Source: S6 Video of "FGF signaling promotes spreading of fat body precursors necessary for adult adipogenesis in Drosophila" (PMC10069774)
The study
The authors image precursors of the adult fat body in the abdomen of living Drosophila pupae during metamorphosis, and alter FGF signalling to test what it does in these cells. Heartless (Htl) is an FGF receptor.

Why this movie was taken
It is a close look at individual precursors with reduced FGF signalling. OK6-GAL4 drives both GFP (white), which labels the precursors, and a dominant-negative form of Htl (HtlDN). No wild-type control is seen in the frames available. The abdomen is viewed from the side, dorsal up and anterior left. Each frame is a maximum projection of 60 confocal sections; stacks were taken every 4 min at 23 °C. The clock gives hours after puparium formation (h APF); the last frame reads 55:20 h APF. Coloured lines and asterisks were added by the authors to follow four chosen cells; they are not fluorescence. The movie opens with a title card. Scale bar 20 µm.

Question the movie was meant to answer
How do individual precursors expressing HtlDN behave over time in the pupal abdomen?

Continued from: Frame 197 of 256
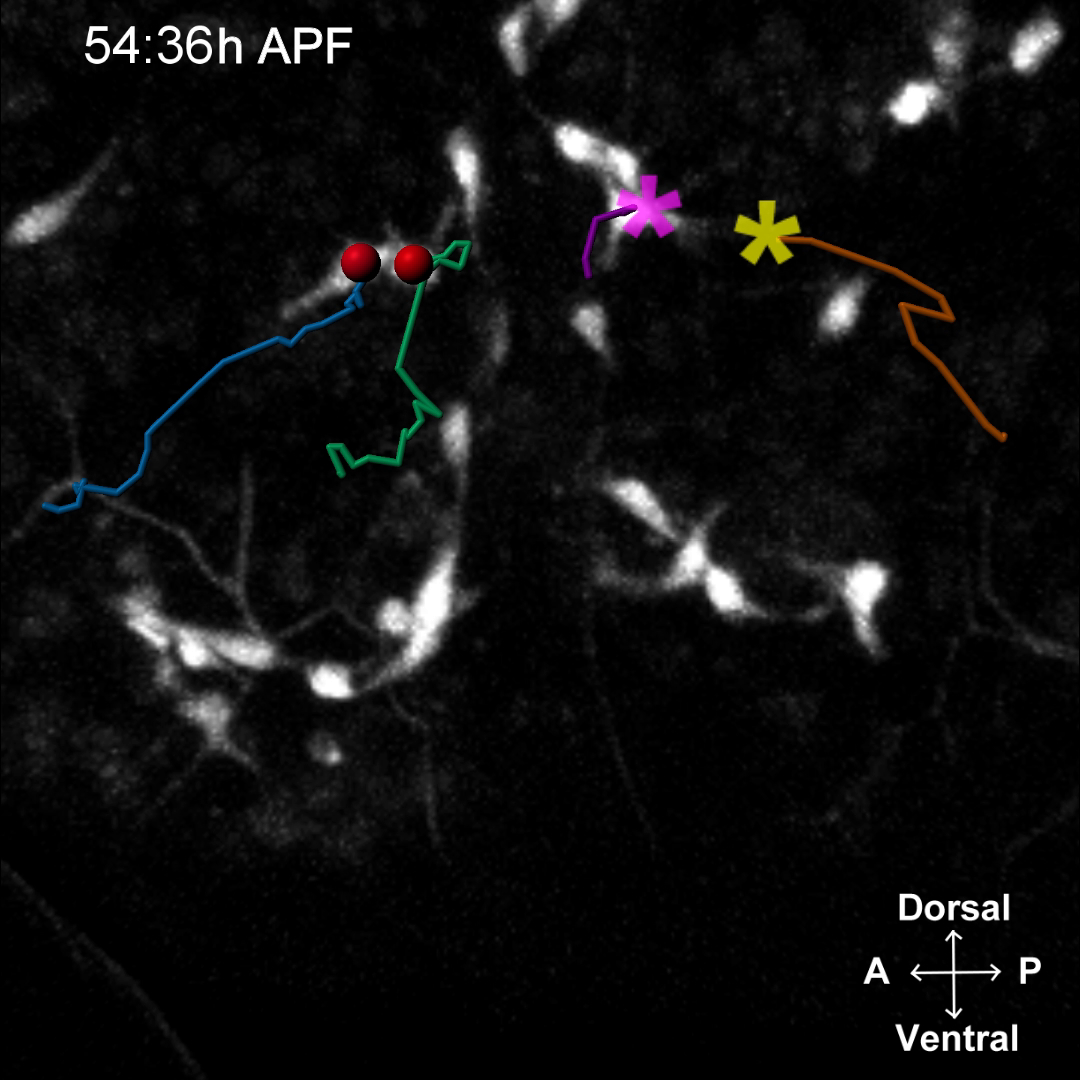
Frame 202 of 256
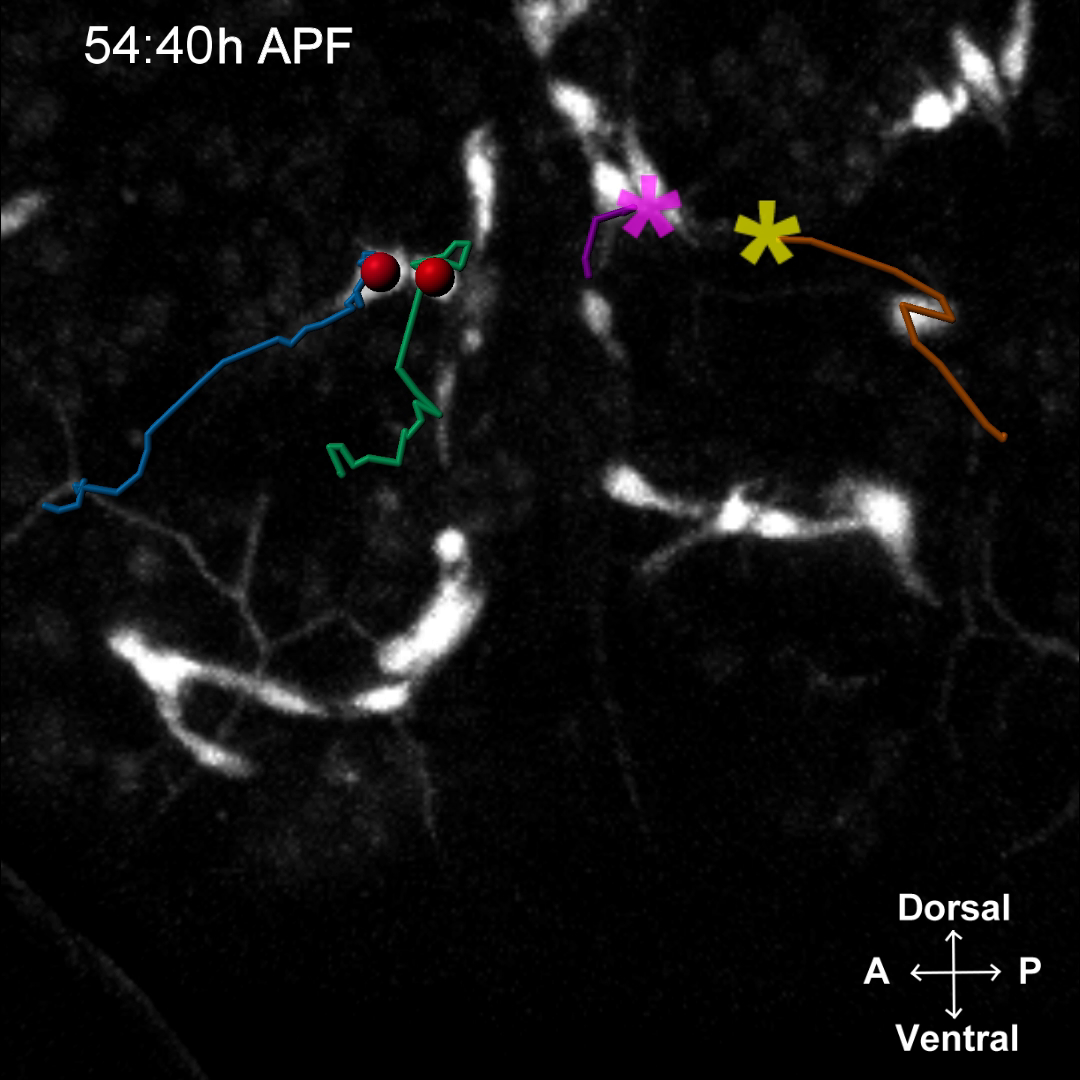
The HtlDN precursors in both ventral groups stretch into smooth strands within 4 min, so low FGF signalling still allows rapid spreading and contact. Most of the posterior chain shifts dorsally and straightens while its anterior end hardly moves, as if thin processes between the bodies were under tension; shared attachment to one track could look the same. In the anterior group, lumpy bodies draw out into a branched, curving strand that passes just ventral to the fork of the axon-like threads and crosses their ventral branches. It does not follow them, so these cells probably hold one another or their common substrate.

The cell leaving that group has its tail cut off or pulled in, and only a thin, dim streak remains near it. It may have broken free and sunk, or simply be stretched. A small round ventral body fades to a faint patch, another possible but unproven loss.

The spindle near the second asterisk, or a replacement, now lies farther posterior, so its dorsal course was not sustained. The two tracked cells edge posteriorly together as the process trailing behind the most anterior one disappears, probably by rear retraction.

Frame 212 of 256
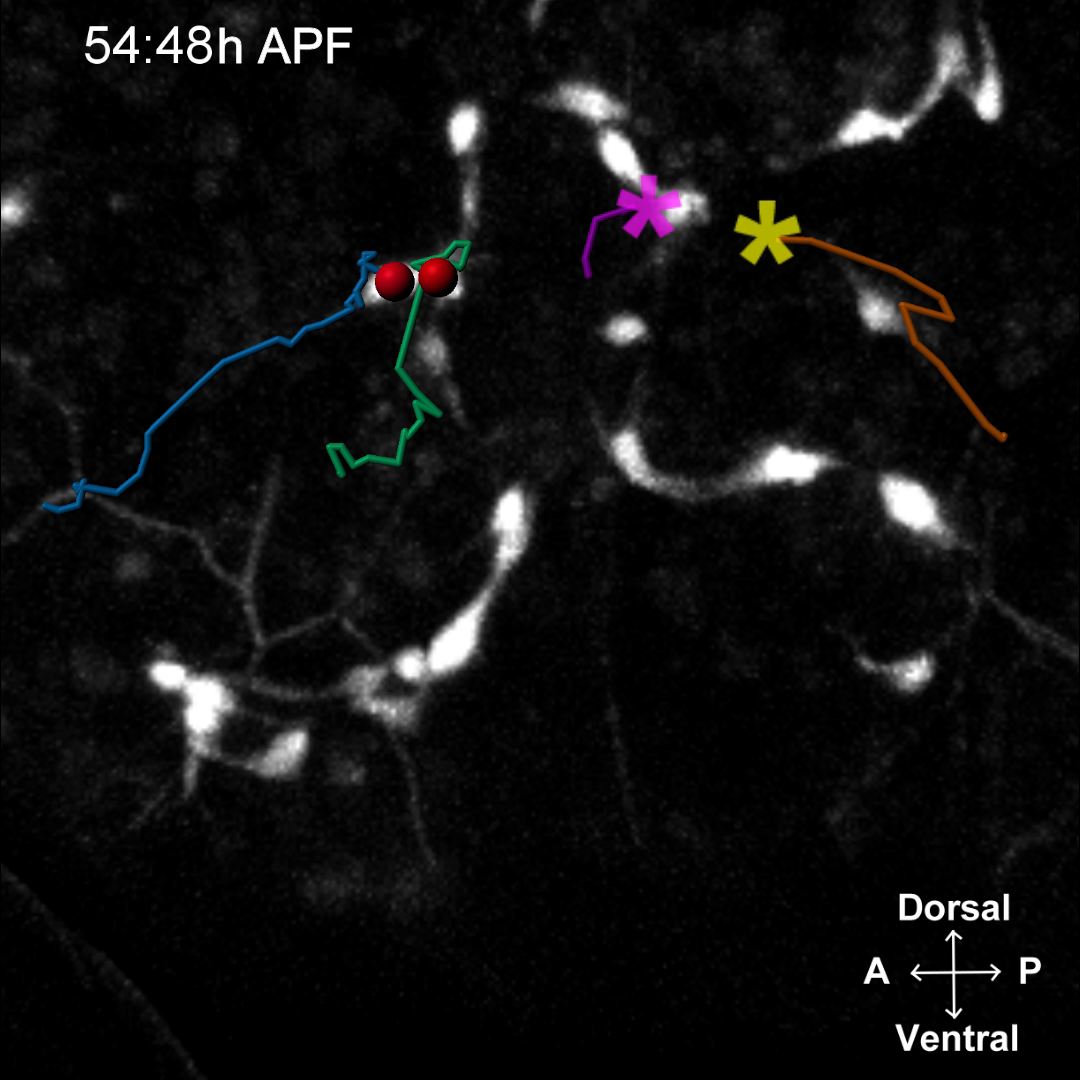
The HtlDN precursors split their ventral strands back into separate cells, so these contacts last only minutes under low FGF signalling. In the posterior chain, the link between the anterior and middle bodies sags instead of straightening, while the posterior body parts from them across a gap. This weakens my tension idea. The anterior body also puts out two dorsal processes, so it is still exploring.

In the anterior group, two joined bodies head dorsally and posteriorly and another shifts posteriorly, leaving only a thin bridge where the strand lay. The bridge is separate from the axon-like threads just dorsal to it, and was not there before the strand formed, so it is probably a cell process drawn out as the cells part.

Dorsally and posteriorly, one cell first sends a long thin process anteriorly and ventrally, then its body follows, typical of crawling. The spindle near the second asterisk instead advances dorsally, then backs up and rounds.

A correction: the streak I thought might be sinking probably gathered into a dim body beside the nearly stationary tracked pair, so detachment is unlikely there. Neither remaining tracked cell is scored as lost.

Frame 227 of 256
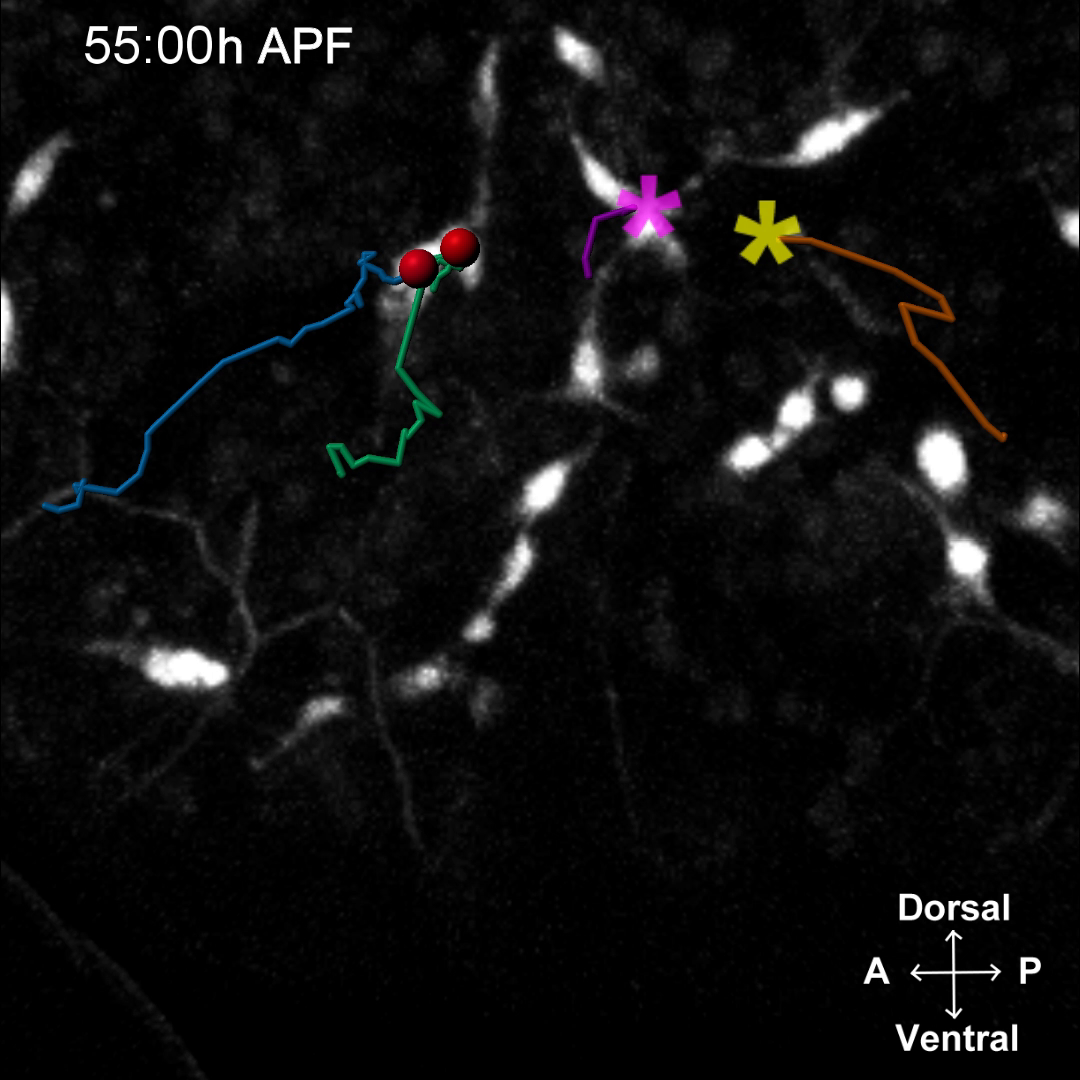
The HtlDN precursors break most of their remaining links in the posterior chain, though the freed cells still explore. The anterior body meets a smaller one, turns star-shaped as its process to the middle body thins and disappears, then shifts dorsally with its front process reaching toward the first asterisk. The middle body compacts, then appears as two joined spheres. Division is possible, but overlapping cells or one dumbbell-shaped cell fit as well.

The rounded former spindle stays spherical, drifting ventrally and then anteriorly with no clear process. This is the best hint yet of a loosened cell still in view.

In the anterior ventral group, the curved strand shrinks within 4 min to a short segment and a small sphere near its dorsal end, is back in almost the same place 4 min later, then becomes a row of beads. Retraction and re-extension fits best, so a sudden loss of signal need not mean permanent loss.

Dorsally, two cells joined by a thin link part: the rear one dims to a faint patch within 4 min, while the front one pulls in its process and crawls anteriorly. The rear cell may have sunk or moved out of view, another possible but unproven detachment. The tracked pair advances modestly dorsally and posteriorly, still unscored as lost.

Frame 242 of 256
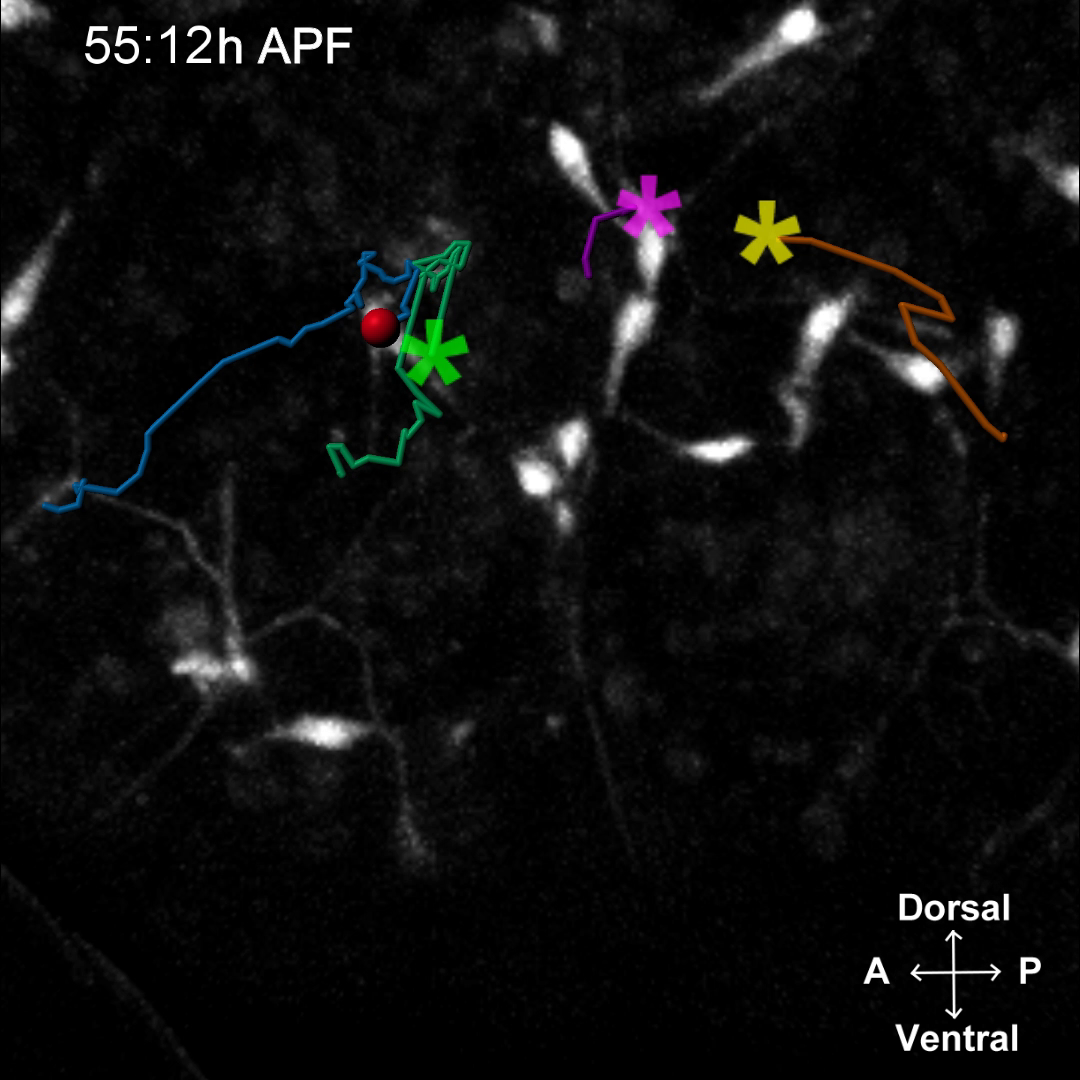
The HtlDN precursors lose a third tracked cell, again abruptly and without a visible rounding step, though overlap hides its outline. The middle tracked cell stays put for 4 min, leaps ventrally in the next 4, undoing much of its earlier dorsal surge, and is then replaced by an asterisk. A failed grip would fit, with low FGF signalling perhaps weakening adhesion, but faint GFP remains beside the mark, so I cannot confirm departure. Its anterior partner retreats ventrally and stays tracked.

The loss may reach beyond the tracked cells. The area of bright GFP in view falls by nearly a third in these 12 min, while the axon-like threads keep their brightness, so bleaching or a focus change is unlikely. Cells could be sinking, thinning out or leaving the field.

A correction: the spherical former spindle I called the best hint of loosening appears to extend a dorsal process, so it probably still grips. The joined spheres beside it separate, one drawing out an anterior process and the other climbing dorsally with a ventral tail. They therefore look like two cells, though recent division remains possible.

The anterior beaded row breaks up as bodies cluster at its dorsal end. Far dorsally, another cell crawls dorsally, trailing a long process.

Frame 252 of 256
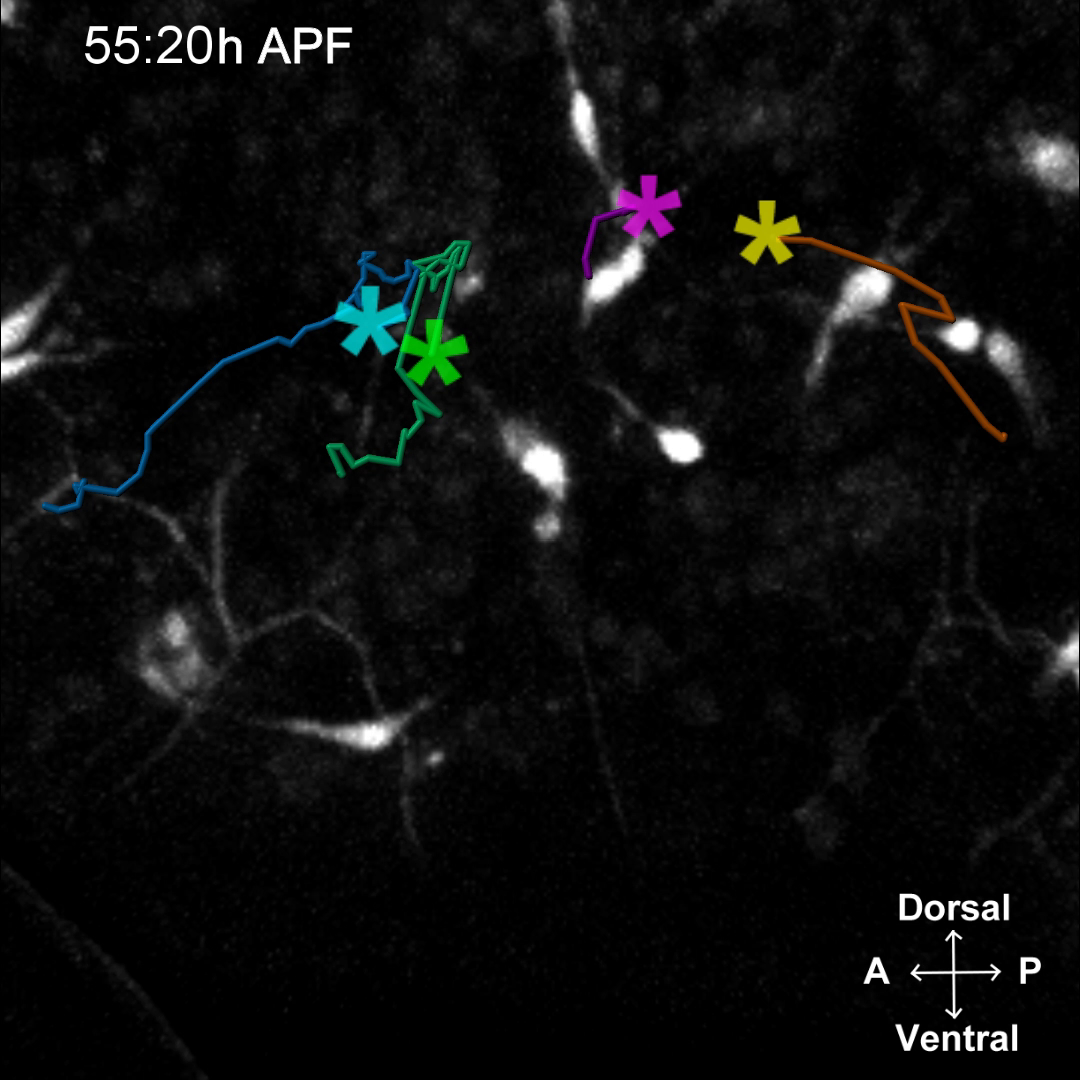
The HtlDN precursors lose the last of the four tracked cells: by 55:16 h APF an asterisk replaces the most anterior one, a single stack after its partner. The two may have pulled on each other or shared a failing attachment, but faint GFP dorsal and posterior to the marks could be either cell, so detachment remains the authors' call.

Some cells around them still crawl. Beside the first asterisk, a precursor extends a long dorsal process while its body thins and advances. Posteriorly, the climbing cell straightens then shortens its tail and puts out thin dorsal processes; another pulls its process off a neighbour and compacts. The anterior ventral group is nearly empty: its bright bodies become a dim ring within 4 min, perhaps by spreading or lifting away, and one spindle-shaped cell is left.

Overall, low FGF signalling leaves motility and some dorsal progress intact. Abrupt losses fit weakened adhesion, but without a control this movie cannot attribute them to HtlDN.

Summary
Adult fat body precursors are motile mesodermal cells that, from other work, spread dorsally along the body wall before maturing into adipocytes. They need direction, protrusions and grip; HtlDN should dampen their FGF input. At 53:00 h APF these cells are already scattered along the flank. They then crawl in bouts, extending processes, pulling up their rears, and repeatedly rounding and respreading.

All four tracked cells end dorsal of where they started, but their paths wander and neighbours often head different ways. By 53:48 an anterior chain has formed; at 54:40 both ventral groups draw into strands, which come apart within minutes.

The authors replace the markers with asterisks by 53:16 (most dorsal cell), 53:48 (posterior), 55:12 (middle) and 55:16 (most anterior), most likely scoring detachment. These losses are abrupt and show no rounding that I could see beforehand. Some precursors remain bright and motile at 55:20, but the area of bright GFP in view halves from about 410 µm² at 54:48 to 200 µm², its lowest, and the anterior ventral group nearly empties. The axon-like threads keep their brightness, so this is not simple bleaching. Part of that group crawled away dorsally; the rest thinned, sank or left the field.

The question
The movie answers this partly. HtlDN precursors stay motile, keep front–rear polarity and can make net dorsal progress, while pausing, backtracking and changing partners (frames 107–252). All four tracked cells are eventually scored as lost (frames 97, 137, 242 and 247), which fits the title's "detachment".

The clearest loss is the posterior cell, whose stretched body gives way to a diffuse band within one 4-min interval (frame 137). The others are obscured by overlap and residual GFP. A maximum projection hides depth, so I never saw a cell leave the body wall. Four chosen cells give no detachment rate, and without a control neither the losses nor the wandering can be assigned to HtlDN. The paper's wider side view (S5 Video) points the same way: bright HtlDN bodies in its ventral part fall from about 200 near 52 h to 120 near 58 h APF, while those with active Htl increase. The two began with very different numbers, so this is supportive only. A link is plausible, since FGF signalling interacts with integrin-mediated adhesion in migrating visceral mesoderm of the embryo [PMC3634451].

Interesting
1. The last two tracked cells stay mostly within about 7 µm of each other from 54:36, both step back ventrally, and are lost one stack apart. They may share an attachment or pull each other off, though chance or misassigned identity is possible. Low confidence. Test: two-colour mosaic labelling with depth-resolved imaging, and laser ablation of one partner.

2. Precursors repeatedly gather near axon-like threads, which could be tracks or sources of cues, but the strand at 54:40 crosses the threads instead of following them. Low to moderate confidence in the association, low in a role. OK6-GAL4 probably also drives HtlDN in motor neurons, so axons could contribute to the phenotype. Test: label axons separately, cut them, and restrict HtlDN to precursors or neurons.

3. Rounding is usually reversible, while scored losses strike spread or stretched cells. Detachment may therefore be sudden adhesion failure under contractile load. Low to moderate confidence. Test: image integrin or talin with myosin every few seconds in control and HtlDN cells, then lower contractility and count losses.

